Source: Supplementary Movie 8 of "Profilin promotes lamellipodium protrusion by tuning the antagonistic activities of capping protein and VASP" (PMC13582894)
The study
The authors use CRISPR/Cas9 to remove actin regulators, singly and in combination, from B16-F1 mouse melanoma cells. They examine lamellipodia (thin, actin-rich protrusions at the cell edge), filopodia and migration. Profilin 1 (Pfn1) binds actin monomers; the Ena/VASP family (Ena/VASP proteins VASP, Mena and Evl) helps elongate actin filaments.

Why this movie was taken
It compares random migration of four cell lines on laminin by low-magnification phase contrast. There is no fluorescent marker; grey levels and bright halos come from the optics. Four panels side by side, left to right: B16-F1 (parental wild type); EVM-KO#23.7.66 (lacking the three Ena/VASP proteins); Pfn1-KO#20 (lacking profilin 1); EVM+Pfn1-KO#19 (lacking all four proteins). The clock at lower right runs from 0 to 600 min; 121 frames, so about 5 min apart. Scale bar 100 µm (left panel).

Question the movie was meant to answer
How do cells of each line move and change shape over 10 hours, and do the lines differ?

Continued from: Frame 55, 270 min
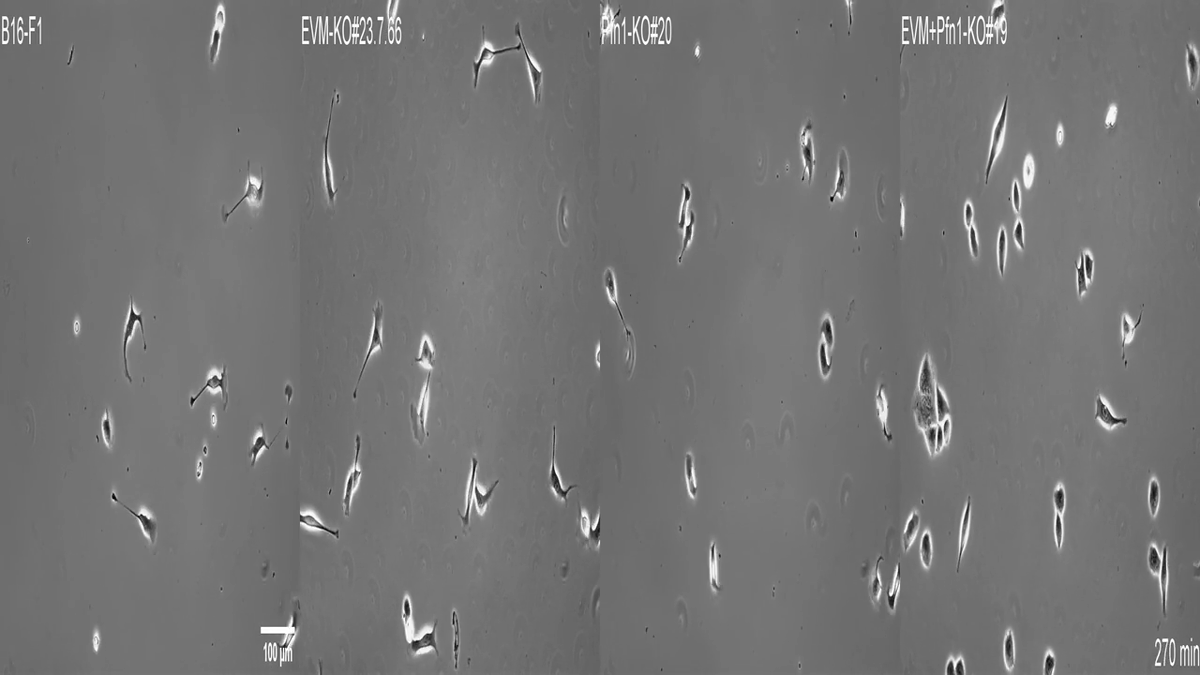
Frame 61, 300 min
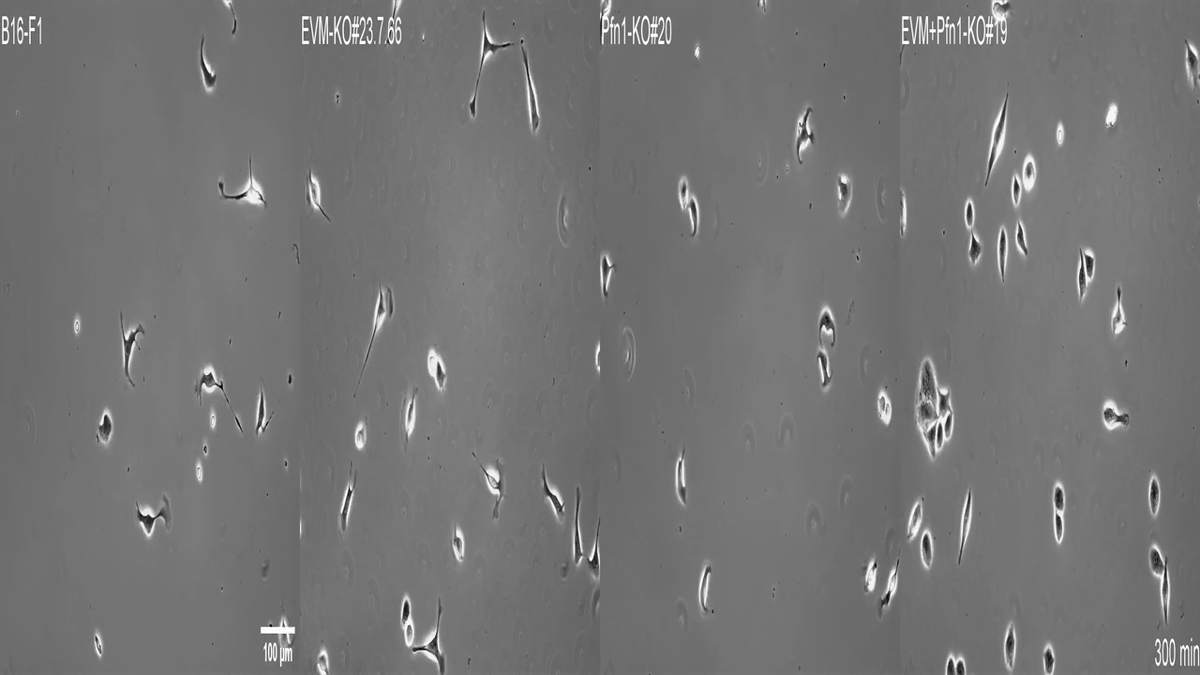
Rounding without Ena/VASP now has more than one meaning. Two neighbours become bright ovals by 275-285 min. One keeps a flat fan and re-elongates by 300 min, as expected of contraction or weakened adhesion; the other reels in a last short process, rounds fully by 290 min and shows two lobes by 300 min, more like division. Two daughters that had overlapped since their division near 130 min draw out along one line and part by 290-295 min, so daughters of this line can stay together for well over two hours. In a touching pair elsewhere, one partner shortens abruptly around 285 min and moves off, while the other keeps a long thin process. A long-tailed cell pushes its broad front forward while its tail tip stays anchored.

Among wild-type cells, one pulls in its long tail by about 285 min and then spreads several lobes; another replaces its tail with one pointing elsewhere, suggesting its polarity was reset.

In the Pfn1 knockout, a long process collapses by about 285 min and a rounded cell reopens into a crescent, with modest displacement. Quadruple-knockout cells scarcely travel; apparent daughters remain close.

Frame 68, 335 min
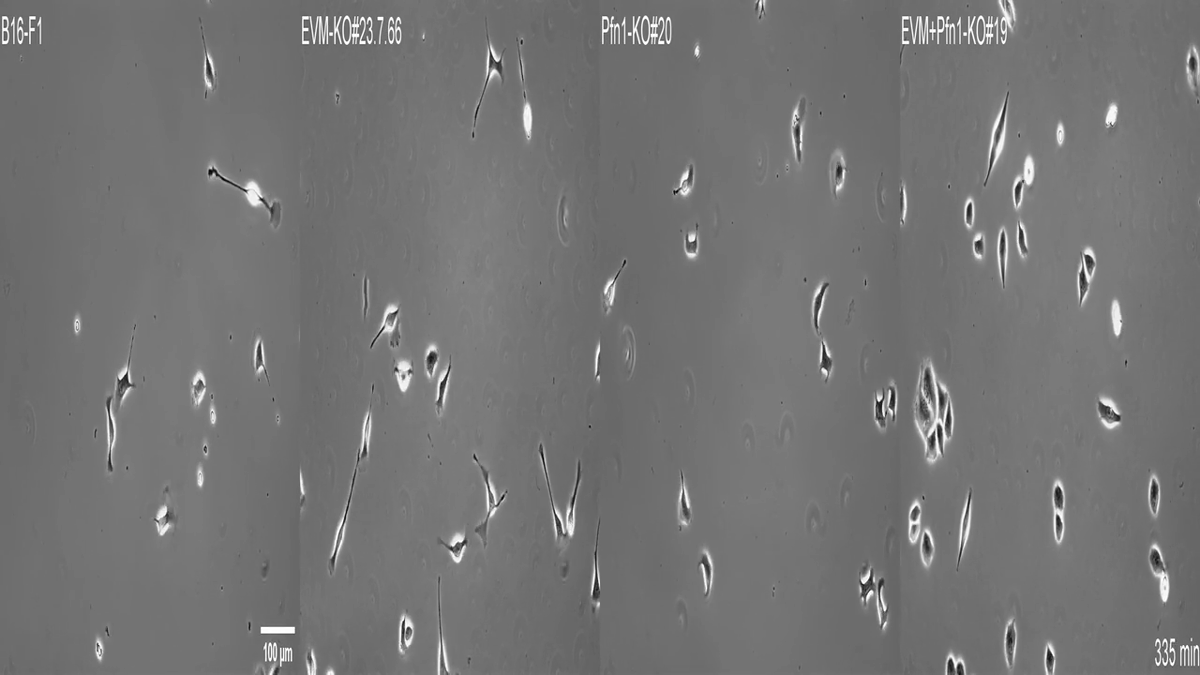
The Ena/VASP-knockout cell that was two-lobed at 300 min is two dark, touching cells by 305 min, and these separate by 320 min as one elongates, so daughters in this line can also part within about 15 min. Nearby, a compact oval draws out and meets a lengthening neighbour end to end, while a spindle contracts into a bright body. The long-tailed cell holds its anchor until 330 min, then shortens its tail abruptly by 335 min, fitting adhesion failure.

In the wild type, a lobed cell resolves into two opposed processes with broad ends and a bright body suspended between them, probably fronts pulling against each other. Another withdraws its tail and becomes compact, and a compact cell elongates toward a neighbour.

In the Pfn1 knockout, a bright oval becomes two bodies by 305 min and another cell extends a process.

Among quadruple knockouts, a cell rounds by 305 min and becomes two by 330-335 min, and several others contract. Most still barely travel, so division and contraction continue despite poor migration.

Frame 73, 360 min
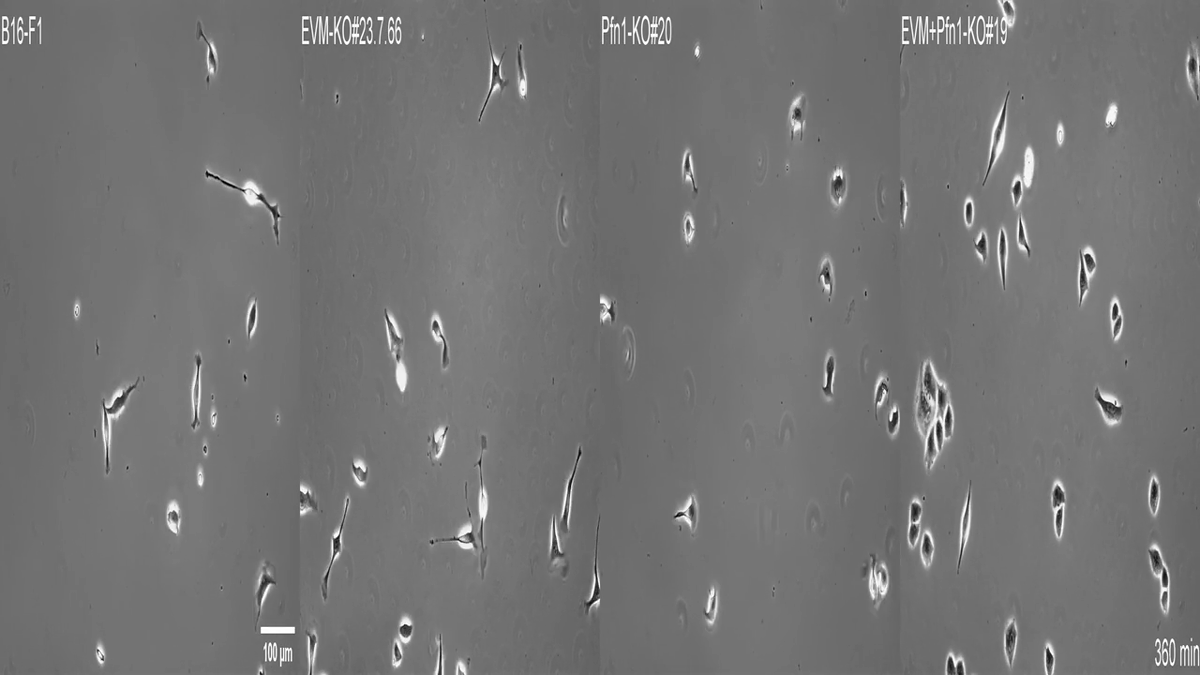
Ena/VASP-knockout daughters can move apart after division: the two that separated by 320 min now head in opposite directions, one trailing a short tail, so both have rebuilt traction and polarity. The pair born at 270 min behaves differently, one daughter sliding past the other by 340 min and then settling beside it, so dispersal is not automatic in this line. The long member of the V-shaped pair loses most of its anchored process between 345 and 350 min, again resembling sudden adhesion failure, and the end-to-end pair parts as one partner contracts into a small body.

Among quadruple knockouts, two bright ovals become two cells each by 355 min, and a third lengthens, perhaps in anaphase. These daughters stay side by side, and established neighbours hardly move, so the shortfall appears to be in dispersal rather than division.

Pfn1-KO cells mostly contract: one long process is gone by 345 min, a spindle shortens, and a spread pair bunches together.

In the wild type, the suspended cell keeps both anchors while one broad end narrows and bends, fitting an unresolved tug-of-war. A compact neighbour elongates into a spindle.

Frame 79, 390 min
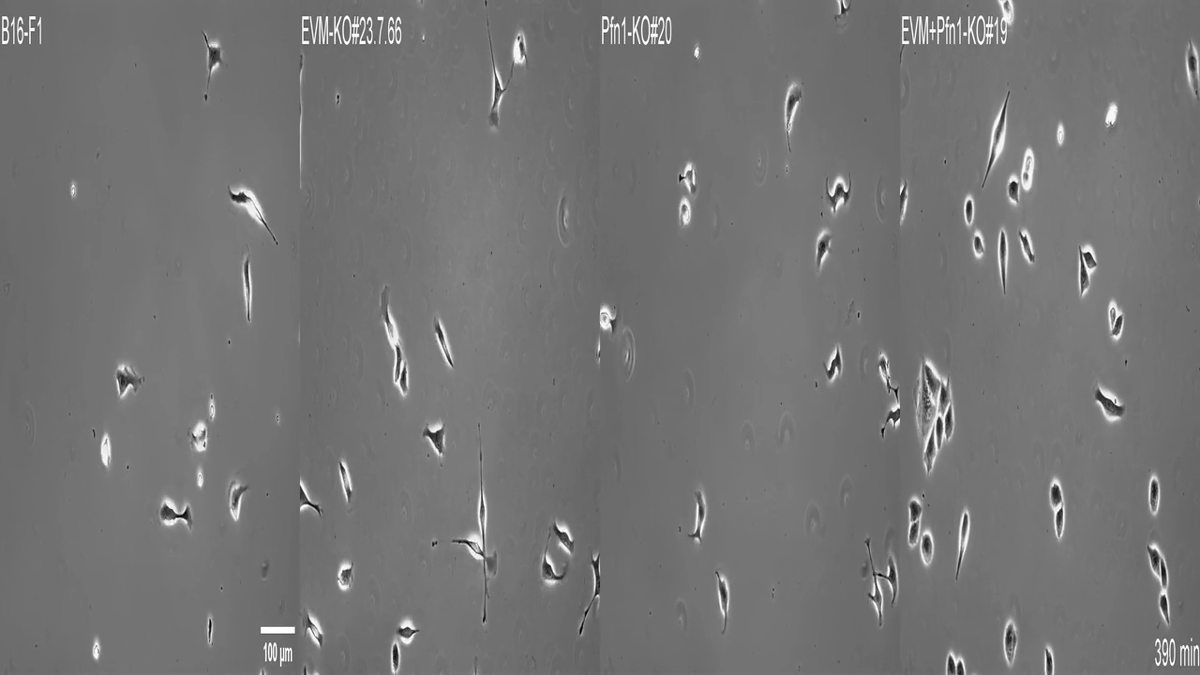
A wild-type tug-of-war now resolves. The suspended cell reels in one arm between about 370 and 385 min while the opposite tip barely moves, so that tip becomes a thin tail behind a broader body. Another two-ended spindle loses one end at 370-375 min; its body gathers at the other end and by 390 min is a bright, knobbly ball, through anchor failure or mitotic rounding. A nearby cell travels more than its own length, drawing out and then shortening into a crescent. A compact cell stretches into two broad lobes joined by a narrow waist, either opposed fronts or late cytokinesis.

Without Ena/VASP, a bright oval becomes two cells by 370 min, and these elongate while still touching. A long spindle contracts into a compact body, while another cell's body advances along one process, trailing a long thin tail.

In the Pfn1 knockout, contracted cells reopen into crescents, and the bunched pair extends branched processes, mostly in place. Quadruple-knockout daughters flatten slightly but remain paired, so post-mitotic spreading still produces almost no dispersal. The cell that lengthened as if in anaphase shows two pale spots but no parting by 390 min, perhaps a stalled cytokinesis.

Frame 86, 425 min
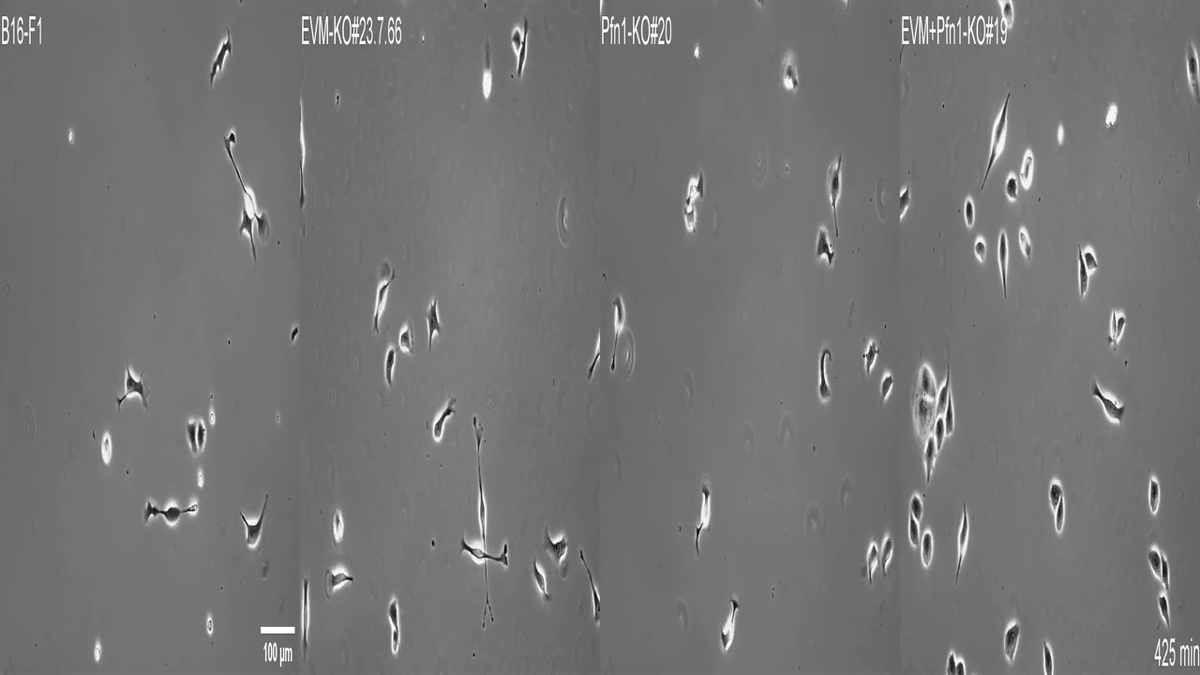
Wild-type cells keep reassigning front and rear. One moves its body toward its former tail tip by 400-410 min, leaving the old broad end as a lengthening, anchored tail; an approaching spindle then meets or overlaps it. The two-lobed cell draws out into opposed processes with a single body between them, so a tug-of-war now fits better than late cytokinesis. The cell that balled up after losing one end stays bright and round, cleaves at about 415 min and is two adjoining bodies by 420 min, so its collapse was probably entry into mitosis rather than a lost tug-of-war.

Without Ena/VASP, a touching chain resolves into three cells by 400 min, which then shift apart. The uppermost cell's long process is lost early as it shortens, becoming a bright oval by 425 min, whereas the longest spindle keeps its processes.

In the Pfn1 knockout, a crescent draws out into a spindle and two branched pairs contract into compact bodies, still with modest travel. Quadruple knockouts barely change: one short spindle shortens toward an oval, but daughters and neighbours stay put, so the contrast in dispersal persists.

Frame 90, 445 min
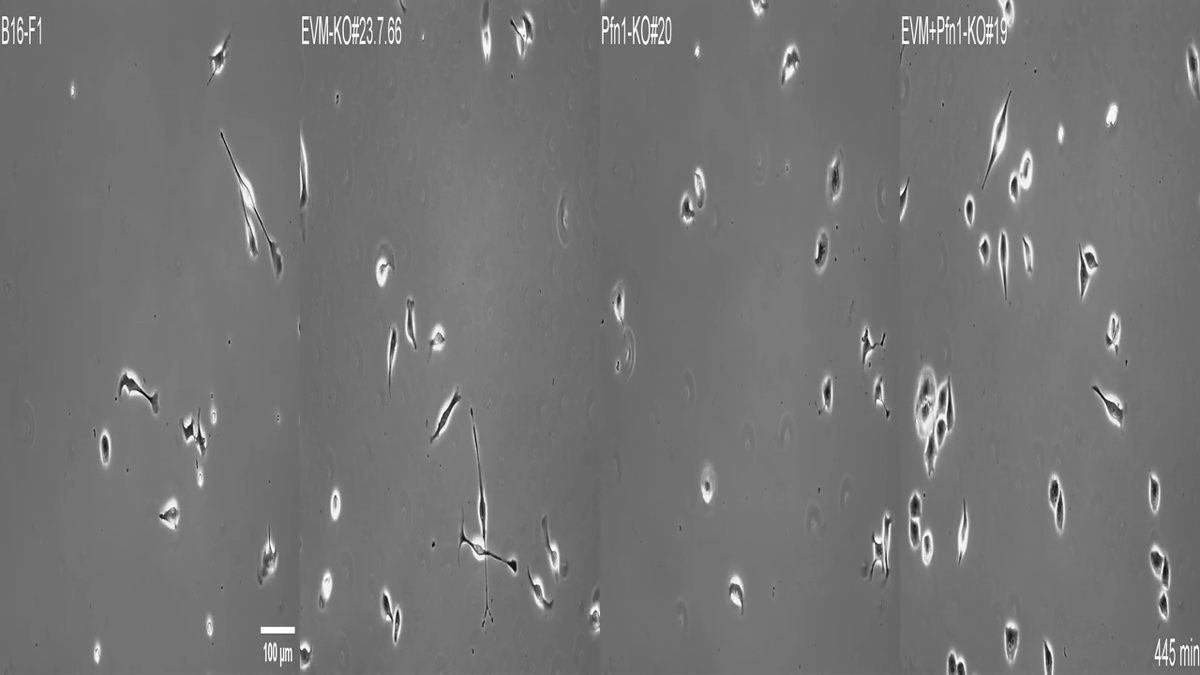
Wild-type cells now show rear release ending both a tug-of-war and a stretch. The cell with opposed processes loses one arm by 435 min and the other by 445 min, becoming compact near its starting point, so neither front won. A V-shaped cell first draws into a long spindle, then between 440 and 445 min shortens abruptly onto its leading end, a net advance probably powered by stored tension. The overlapping pair lengthens side by side, and the probable daughters sprout angular processes.

Without Ena/VASP, a broad-fronted cell reels in its tail, another contracts into a bright body by 445 min, and one resolves into two, dividing or simply unstacking. The longest spindle stays anchored while a cell crossing it enlarges one end and thins the other, an apparent shift in front dominance.

Several Pfn1-KO spindles and crescents collapse in place, while two neighbouring cells grow branched processes. Quadruple knockouts barely change, so their low motility persists even between divisions.

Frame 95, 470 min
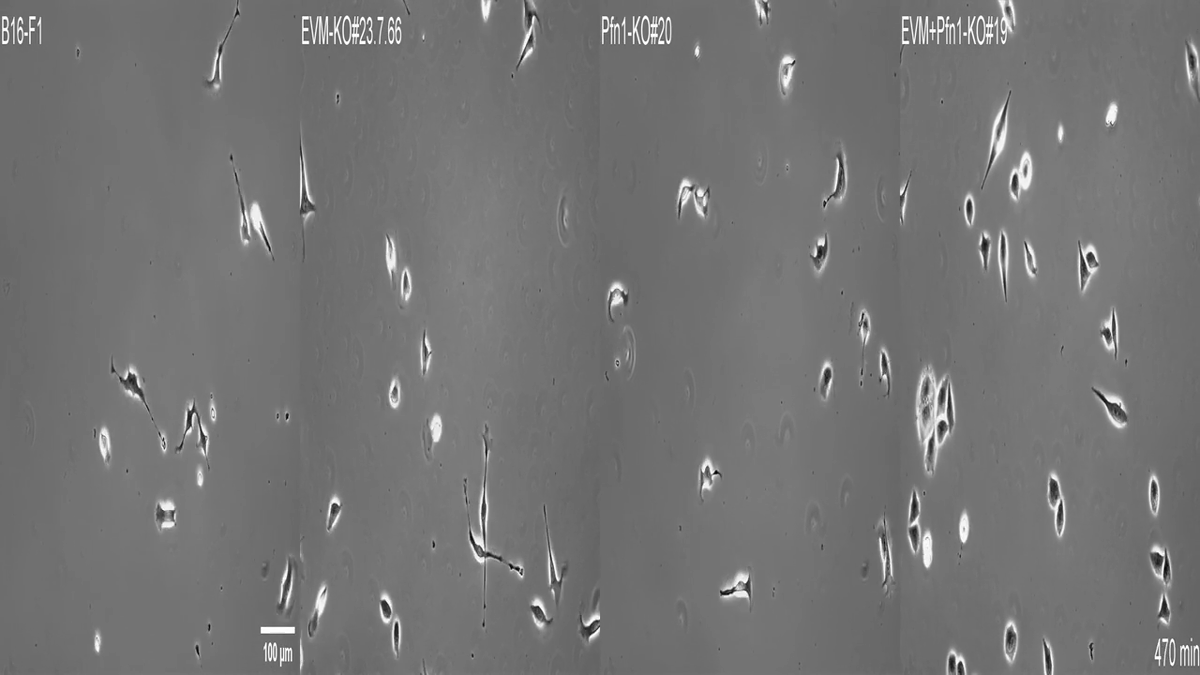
Without Ena/VASP, a process that fails can be rebuilt within minutes. The longest spindle's upper process, thin and stretched, pulls back by 455 min, then grows a small flat fan and partly re-extends by 465-470 min, so new protrusion probably restored its grip. The crossing cell regrows the arm that had been thinning; its flattened tip has become thin and beaded by 470 min, so the earlier shift in front dominance was only temporary. Two spindles contract into ovals by 455 min. Another loses its rear process around 465 min, yet its bright body keeps a flat front, suggesting contraction confined to the rear.

In the wild type, the overlapping pair shortens and separates. Another cell pushes out a process with a broad, flat tip that keeps advancing while the body stays behind, so the process is drawn into a thin thread by 465 min. The probable daughters extend arched processes.

Pfn1-KO cells reopen into crescents or two-ended forms with modest travel, while one branched cell retracts, leaving a beaded strand.

Among quadruple knockouts, one spindle and one compact neighbour become bright ovals by 455-460 min and another cell turns angular, but nearly all stay put.

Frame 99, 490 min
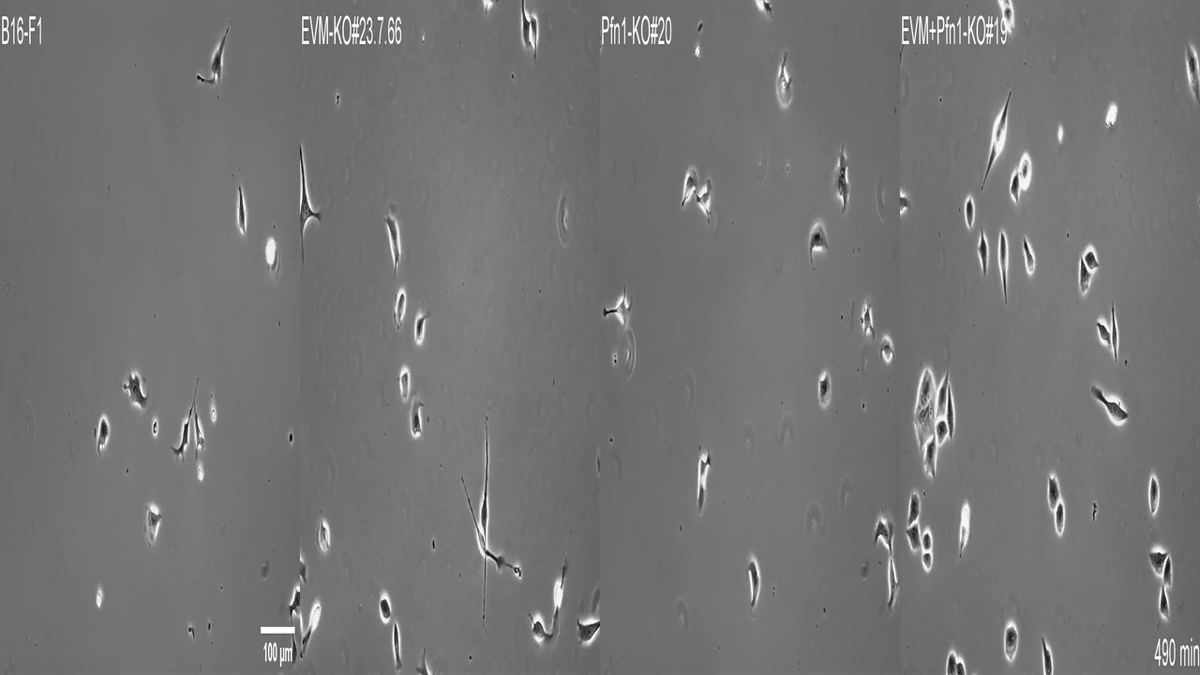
Wild-type cells show both costs and payoffs of stretching. The cell with the thread-like process shortens abruptly between 475 and 480 min, leaving a small, persistent body where its advancing tip had been; the process probably tore, stranding an adherent fragment, as happened to the long spindle near 45 min. A spindle nearby spreads a flat front as its tail disappears, and its bright body follows. The compact cell briefly fans out a broad sheet, then narrows by 490 min.

Without Ena/VASP, the rear-contracted cell with a flat front flattens fully by 475 min and then shifts. Another draws out until 480 min, then pulls in its thin rear by 490 min, ending up toward its other end. A long process collapses by 480 min, yet the longest spindle stays anchored.

In the Pfn1 knockout, a branched cell rounds by 475 min and reopens into a crescent nearby, too quickly to suggest mitosis, while a neighbour becomes two-ended. Among quadruple knockouts, one bright oval becomes two touching bodies by 480 min, probably another division, and another elongates, but most cells remain in place.

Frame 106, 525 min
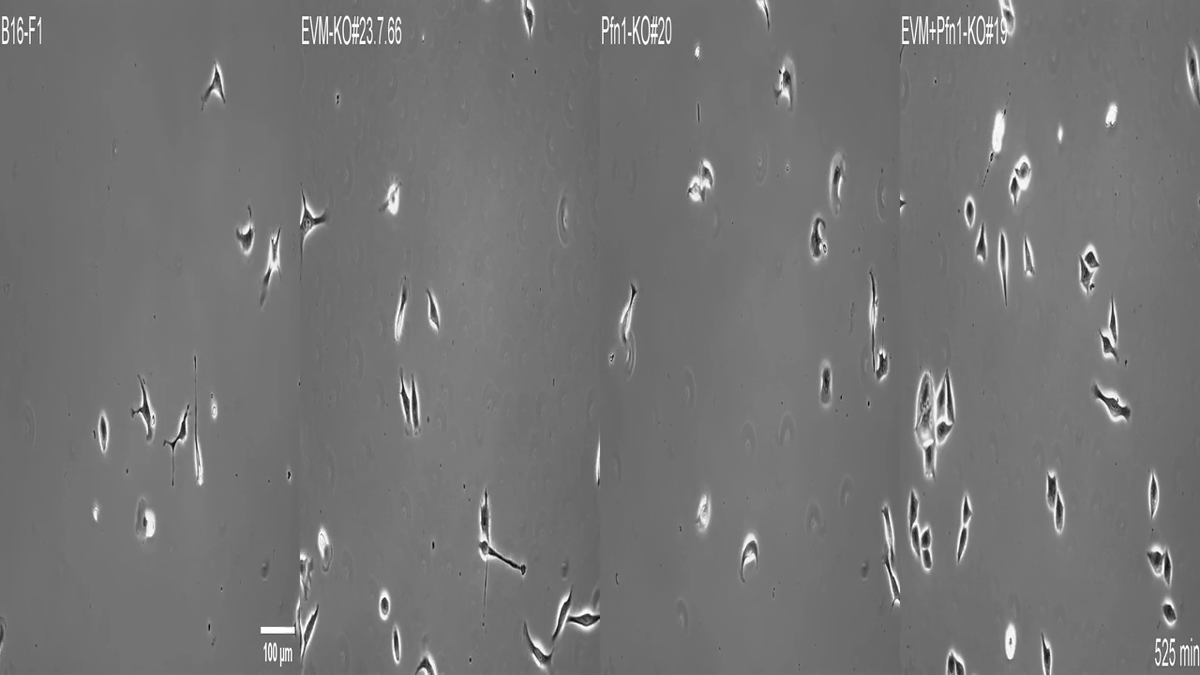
Without Ena/VASP, two entwined cells lose their grips separately. The cell crossing the longest spindle drops its thin side process by 500 min, leaving a speck at the old tip; the spindle's own upper process then thins and shortens markedly by 520-525 min, while its opposite tail still holds, so adhesions at a cell's two ends fail at different times. Two compact neighbours draw out into parallel spindles, and a third rounds around 510 min before re-elongating. Another advances at its upper end, then pulls in its rear, repeating the usual protrusion-release sequence.

In the wild type, the bright, rounded cell flattens and becomes two-ended, while its neighbour turns into a crescent as it shifts. A compact cell grows branched processes.

In the Pfn1 knockout, one cell withdraws its side process by 500-510 min and re-extends along a different axis; a spindle contracts to an oval nearly in place.

Among quadruple knockouts, the elongating bright cell becomes two, probably by division, and a long spindle rounds up by 510 min, leaving thin strands at both former ends, through mitotic entry or contraction. Most neighbours still hardly move.

